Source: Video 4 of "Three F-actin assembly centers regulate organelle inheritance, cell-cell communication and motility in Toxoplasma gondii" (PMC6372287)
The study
The authors combine a fluorescent actin chromobody with disruption of genes for formins (actin nucleators), myosins and signalling proteins in the parasite Toxoplasma gondii, to ask which formin makes which actin filaments and how this relates to parasite behaviour.

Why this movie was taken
It follows filamentous actin live in parasites outside host cells. Wild-type tachyzoites expressing Cb-GFPTy (GFP-tagged actin chromobody that binds F-actin; shown in green, with some diffuse signal in the cell) lie on gelatin-coated glass and are stimulated with 5 µM BIPPO, a phosphodiesterase inhibitor that activates the parasite kinase PKG. The paper notes that BIPPO itself changes background fluorescence. Single panel, widefield fluorescence, 100x oil objective; the methods give 25 frames per second. No clock or scale bar is visible in the frames supplied, many frames of the file are repeats, and real elapsed time is not stated. No label marks the apical or basal end.

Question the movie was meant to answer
After BIPPO, does the distribution of the F-actin signal within a parasite change, and how does any change relate in time to whether the parasite moves?

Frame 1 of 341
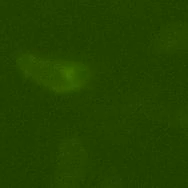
The subject is a Toxoplasma tachyzoite outside its host, a crescent-shaped cell that moves by gliding rather than by changing shape. In the standard model, formin 1 at the apical tip nucleates short actin filaments. Myosin A, anchored in the inner membrane complex beneath the plasma membrane, drives these filaments rearward. Because they are coupled to secreted adhesins gripping the substrate, the parasite is pushed forward. Other work places formin 2 near the Golgi and apicoplast, where it makes a second actin pool on the apical side of the nucleus (PMC6893294, PMC6785269). BIPPO blocks cyclic nucleotide breakdown, so PKG becomes active, calcium rises and adhesins are secreted. The movie asks whether F-actin redistributes under that signal, and whether it does so before or after movement starts.

At this point most of the chromobody appears diffuse, filling a cell that tapers at one end. One blurred concentration lies inside the broader half, about seven tenths of the way from the tapered end and roughly 2.5 times as bright as the mid-body; neither pole has a strong accumulation. It could be the juxtanuclear actin pool, but no organelle marker confirms this, and unbound chromobody or cell thickness may contribute. If it is, the broad end is probably apical and the tapered end basal, because that pool normally lies ahead of the nucleus; outline alone does not settle polarity. A single frame cannot show whether the parasite is moving or whether BIPPO has begun to act.

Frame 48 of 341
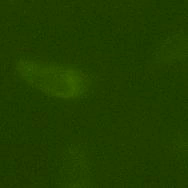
The parasite has not started gliding, and its internal actin pool probably stays where it was while looking less compact. The concentration inside the broader half persists at first, then softens as the whole cell blurs. When the outline sharpens again, the signal is a broader, fainter band about three quarters of the way from the tapered end, almost the same position as before, but now about 1.8 times the mid-body rather than 2.5 times. The cell keeps its orientation and shifts only slightly sideways, in the same direction as its faint neighbours, which suggests drift of the field rather than motor-driven travel.

Actin turnover in the juxtanuclear pool could have reduced the number of filaments there. However, the focus changed between the two sharp views, so the densest part of the pool may simply lie outside the current plane. No cap has formed at either pole even though the outline is sharp again, so neither relocation to a pole nor a response to PKG signalling is shown.

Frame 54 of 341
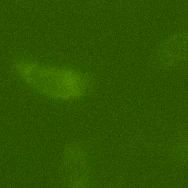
The parasite is still stationary, and the sudden brightening reports the recording conditions rather than new actin assembly. The parasite, its faint neighbours and the cell-free background all brighten together in an abrupt step. Fluorescent drug spreading in the medium would lift the background but leave each cell's excess over it unchanged. Here the excess of the parasite and of its neighbours rises by about 1.5-fold, much as the background does, so a change of exposure, illumination or display is the simpler cause. BIPPO is known to alter background fluorescence, so it may still contribute, but this step does not establish when the drug arrived.

Within the parasite the distribution is essentially unchanged. Chromobody remains strongest in the broad, probably apical half, as a diffuse patch rather than a cap. A slight concentration near the tapered, probably basal end looks clearer, but relative to the rest of the cell it is no stronger than just before the step, so the brightening has only revealed it. Neither redistribution nor gliding is established yet.

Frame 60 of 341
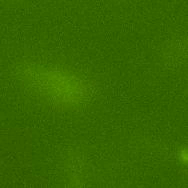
The parasite still has not begun to glide, and this interval gives no sound evidence that its actin has rearranged. The field brightens further, as a continued change in exposure or display would do, with a contribution from BIPPO in the medium still possible. The parasite keeps its orientation and shifts only slightly, but its whole outline softens. The slight concentration at the tapered, probably basal end fades, and the signal in the broad half becomes one central haze. Filament disassembly could disperse bound chromobody, but it would not blur the cell's edges as well, so defocus, perhaps from liquid being added, is the simpler explanation.

The compact bright object at the edge of the field sharpens again at the same moment. It was also sharp during the earlier spell when this parasite was blurred, and faint while the parasite was sharp. It therefore lies at a different height, perhaps as part of another parasite, and it supports a change of focal plane rather than a new arrival. PKG signalling may already be under way, but neither a polar focus nor motility yet reports it.

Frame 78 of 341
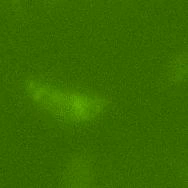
The parasite is still being carried rather than gliding, and its internal actin pool has probably been present throughout. The cell shifts sideways along with its faint neighbours, the nearer of which moves almost the same distance, and the compact object noted earlier slips out of the field in a similar direction. Stage drift or liquid flow explains this shared movement better than myosin A pulling on filaments in one cell.

As the cell comes back into focus, its edges sharpen and chromobody is again concentrated inside the broad half, set back from the end, at the same relative position as at the start. This fits a persistent juxtanuclear pool, perhaps made by formin 2. It stands out less than at the start, about 1.6 times the mid-body rather than 2.5 times, so some filaments may have been lost from it, although a different tilt or focal plane could also lower it. Small concentrations near the tapered, probably basal end are also clearer. They could be filaments gathering at the rear, but the sharper focus alone could have revealed them. With no basal cap and no independent travel, a response to PKG activation is not yet demonstrated.

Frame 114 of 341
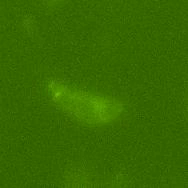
The parasite now shows its first clear actin accumulation at the tapered, probably basal end, while gliding remains undemonstrated. Chromobody first sharpens at the extreme tip, reaching about twice the signal of the mid-body. After an intervening softer view, it forms a small bright spot just behind the tip, with weaker signal still at the tip itself. Rearward delivery of filaments after PKG and calcium activation would fit; in other work BIPPO drives F-actin to the basal end, and this requires myosin A (PMC6893294). However, tip and setback spot are never bright together here, so rolling or tilting of the cell, or focus, may be exposing two neighbouring patches in turn. The internal pool persists but looks more diffuse, without proof that its filaments moved to the tip.

The parasite shifts broad end first by about a quarter of its length, the direction expected for apical-first gliding if the polarity guess holds. A small neighbour shifts similarly, though, while a blurred one moves mainly in a different direction. Flow carrying loosely attached cells is therefore at least as likely as slow gliding.

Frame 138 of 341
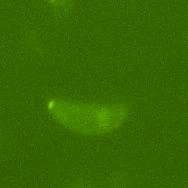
The parasite now shows strong evidence of an actin focus at its tapered, probably basal pole, and it appears before any clear gliding. The earlier spot behind the tip fades without visibly travelling along the cell. The tip stays blurred for a while, then a compact chromobody focus appears abruptly, from one recorded image to the next, at its extreme end. It is about three times as bright as the mid-body and the brightest signal seen in this cell. The medium does not brighten with it, so BIPPO's background effect is an unlikely cause. Filaments gathered at the rear downstream of PKG and calcium would fit, as BIPPO does in other work (PMC6893294), but a lifted tip dropping back into focus could reveal existing filaments just as suddenly.

The internal pool persists, so it has not visibly emptied to supply the tip. The tapered end swings sideways while the broad end shifts much less. Neighbours share some of the shift, but drift alone cannot turn the cell; pivoting on a loose attachment, through flow or weak motor activity, is plausible.

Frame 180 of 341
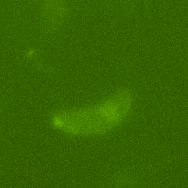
The parasite now makes its clearest change of posture so far, and the actin focus at its tapered, probably basal tip was there beforehand. The focus stays at the extreme end through several views while the cell hardly moves, so a stable filament pool at the tip is more likely than a passing flash. For part of this time a weaker second spot sits just behind it, about one sixth of the body length away, so the tip and the setback spot seen earlier can exist together as two patches. The tip focus then dims and disappears as the tip blurs, and returns broader and weaker. Defocus explains this more simply than disassembly and regrowth.

The turn comes late and quickly. The two ends swing in opposite directions, turning the cell by about 20 degrees, and the body looks more strongly curved, while a small neighbour only drifts slowly. Shared drift cannot do that. Myosin-driven twisting on a partial attachment, active flexing, or flow rolling a loose cell are all possible, and rolling alone could expose the crescent shape.

The internal pool remains, and the parasite has not travelled forward.

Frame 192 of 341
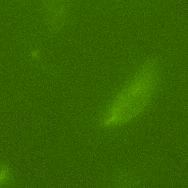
The parasite now makes its first convincing independent travel, probably the onset of gliding, and moves broad end first. The broad end advances before the tapered end is drawn after it, and the body straightens as it shifts about half its length, roughly along its own axis. The small neighbour barely moves, so field drift cannot explain this, although flow on a loosely attached cell remains possible.

Because gliding is normally apical-first, this supports the polarity guessed from the internal pool: the broad end is probably apical, and the chromobody focus at the tapered end a posterior actin accumulation. Formin 1 filaments made at the front and carried rearward could supply it; in other work myosin A is needed for basal accumulation after BIPPO (PMC6893294). No such transport is visible here.

That focus was present before travel. It blurs as the front advances, then a weaker, narrow streak reappears at the trailing tip. The internal pool is less distinct, but defocus prevents concluding that it emptied.

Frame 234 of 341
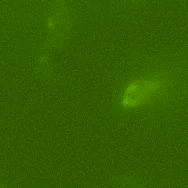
The parasite's brief travel stalls, and the cell probably tips up on its trailing end, which is now the best evidence for a posterior actin accumulation. The trailing end follows the front a short way, then nearly stops, while the visible body shortens to roughly two-thirds of its length and turns. A tachyzoite's pellicle is stiff, so tilting is likelier than contraction, and the blurred front with a sharp rear fits that. In other work, activated parasites can stand on their posterior end and twirl, but no spin is visible here.

Chromobody at the trailing tip is lost early, then returns as a persistent bright focus, with signal along the nearby cell margins forming a cup-like outline. Filaments moved rearward by myosin A beneath the plasma membrane could produce this. However, the focus predates travel, and viewing a tilted rear end-on would also intensify peripheral signal, so new accumulation is not proven. The internal pool is no longer distinct, but tilt may hide it.

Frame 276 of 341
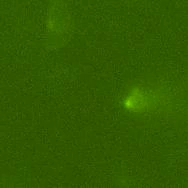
The parasite's rear actin resolves into two discrete patches while the cell stays anchored there. Within the cup-like outline, chromobody first sharpens into a compact spot on one shoulder of the rear, which persists through several views. The trailing tip then strengthens, and finally becomes a single dominant focus as the shoulder spot fades. The medium does not brighten alongside, so BIPPO's background effect does not explain these local changes. A similar pair, a tip focus with a second spot at about the same spacing, was already present before the travel, so these patches need not be newly assembled. Filaments delivered rearward by myosin A and then gathered at the basal pole would fit, but the shoulder spot hardly moves before fading, so transfer to the tip is not shown.

The body still swings about its nearly fixed rear, and its front dissolves into haze, which supports tilting on the posterior end. Tilting could bring one patch into focus as the other leaves it, for example if both belong to a single ring or cap around the basal pole. Strong rear actin now coincides with no forward travel, so accumulation alone does not guarantee gliding.

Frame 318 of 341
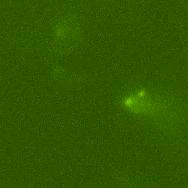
The parasite stays anchored by its rear, and its posterior actin again resolves into two discrete patches while the body pivots. The tip focus holds its place throughout. Chromobody on the shoulder is at first only a faint haze, then sharpens into a compact spot about as bright as the tip, moves slightly away from it, and persists. As the shoulder brightens, the tip dims by about a fifth and then begins to recover, the reverse of the exchange seen in the previous interval. Such a see-saw is what a tilting cell would give if it brought the two sites into focus in turn. Filaments shifting between the sites could also produce it, but nothing is seen passing between them.

Meanwhile the blurred front swings by more than 20 degrees toward the side opposite the spot, with little movement at the rear. Myosin-driven pivoting on a posterior attachment would fit, as would flow pushing a tethered cell. Rolling could bring an existing cortical patch into view, but local assembly remains possible. Because the spot sits at or just beyond the cell margin, it may even be membrane or material being left behind. Forward gliding has not resumed, despite persistent rear F-actin.

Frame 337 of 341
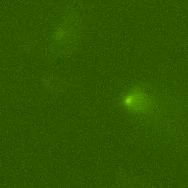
The parasite is probably standing more upright on its rear, with a persistent F-actin focus at the point where it stays held. The elongated haze of the body shortens into a rounded halo beside the tip, while the tip focus stays compact and hardly moves. A plain loss of focus would have blurred the tip too, so tilting is likelier. Motor-driven pivoting on a posterior attachment would fit, though flow could also lift a tethered cell, and no full turn is visible to establish twirling.

The shoulder patch dims first, edges slightly toward the tip, then dissolves into haze without visibly merging with it. Its cortex has probably tilted out of the focal plane, although filament disassembly is possible. Material left on the glass should have stayed sharp alongside the tip, so my suggestion of shed membrane now looks less likely.

Overall, posterior F-actin appears before the brief travel and outlasts it, so it does not by itself report forward gliding.

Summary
A tachyzoite glides when myosin A, beneath the plasma membrane, drives short actin filaments rearward while adhesins coupled to them grip the substrate. BIPPO, through PKG, is known to raise calcium and promote adhesin secretion. No clock is shown, so times are frame numbers; each distinct image is repeated for five or six frames.

At frame 1 the chromobody is mostly diffuse, with one internal concentration in the broad half. Parasite, neighbours and medium all brighten between frames 48 and 60. The cells' excess over the medium rises in proportion, so this looks like an exposure or display change and does not date BIPPO's arrival. A first focus at the tapered tip, about twice the mid-body signal, appears at frames 84 to 90. By frame 138 a compact F-actin focus about three times the mid-body sits there while the internal pool remains. The body turns by frame 180 and travels about half its length, broad end first, by frame 192, so the tapered end is probably basal. Travel stalls by frame 234. The parasite then pivots on its nearly fixed rear, probably tilting upright by frame 337, with the posterior focus still bright. Focus changes recur throughout, so signal loss does not prove filament disassembly.

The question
This movie answers the question partly. F-actin signal does change distribution: the sharp views at frames 1 to 12 and 48 to 54 show no bright tip focus, whereas frame 138 shows one at the probably basal end. This precedes the turn by frame 180 and the travel between frames 180 and 192, so accumulation comes before clear movement in this cell. An earlier slow shift (frames 78 to 126) is largely shared with a small neighbour and is probably drift or flow. The focus also persists without forward travel (frames 234 to 337), so it does not by itself report or guarantee gliding. Other work agrees that BIPPO sends F-actin to the basal end, and that this needs myosin A (PMC6893294). In a companion recording of this study, a parasite that stays put in extracellular buffer gathers F-actin at its narrower end, reported as basal.

The limits are one well-resolved cell, polarity inferred from travel direction and the internal pool, an unmarked drug addition, and changing focus and background. A blurred neighbour also shows a compact spot from frame 222 onward, but its site in that cell is unclear. The internal pool stands out less by frame 138 (about 1.6 times the mid-body, against 2.5 at frame 1). Most of that fall came before the tip focus and across focus changes, so transfer from the pool to the rear is not shown.

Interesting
1. The F-actin-rich rear stays nearly fixed while the body pivots (frames 234 to 337). Posterior filaments may couple to adhesins holding the parasite there. Moderately sure of the holding, unsure of the cause. Test: interference reflection or TIRF imaging of contacts, with flow controls and myosin A or formin 1 mutants.

2. Posterior signal resolves into a tip focus and a second patch about one sixth of a body length away, both before travel (frames 144 to 156) and after it (frames 240 to 269 and 294 to 327). After travel, one tends to dim as the other brightens. They may be two parts of one ring or cap around the basal pole, tilting through focus, rather than filaments moving between sites. Moderately sure of the pair, low confidence in the ring. Test: fast volumetric imaging with basal and inner membrane complex markers.

3. The internal pool lies in the leading half and coexists with the posterior focus (frame 138). If it is the formin 2 pool near the Golgi and apicoplast, on the apical side of the nucleus (PMC6785269, PMC6893294), its position supports the inferred polarity and suggests two separately maintained pools. Moderately sure of coexistence, unsure of identity. Test: Golgi, apicoplast and apical markers in formin 1 and formin 2 mutants, with photobleaching to look for exchange.

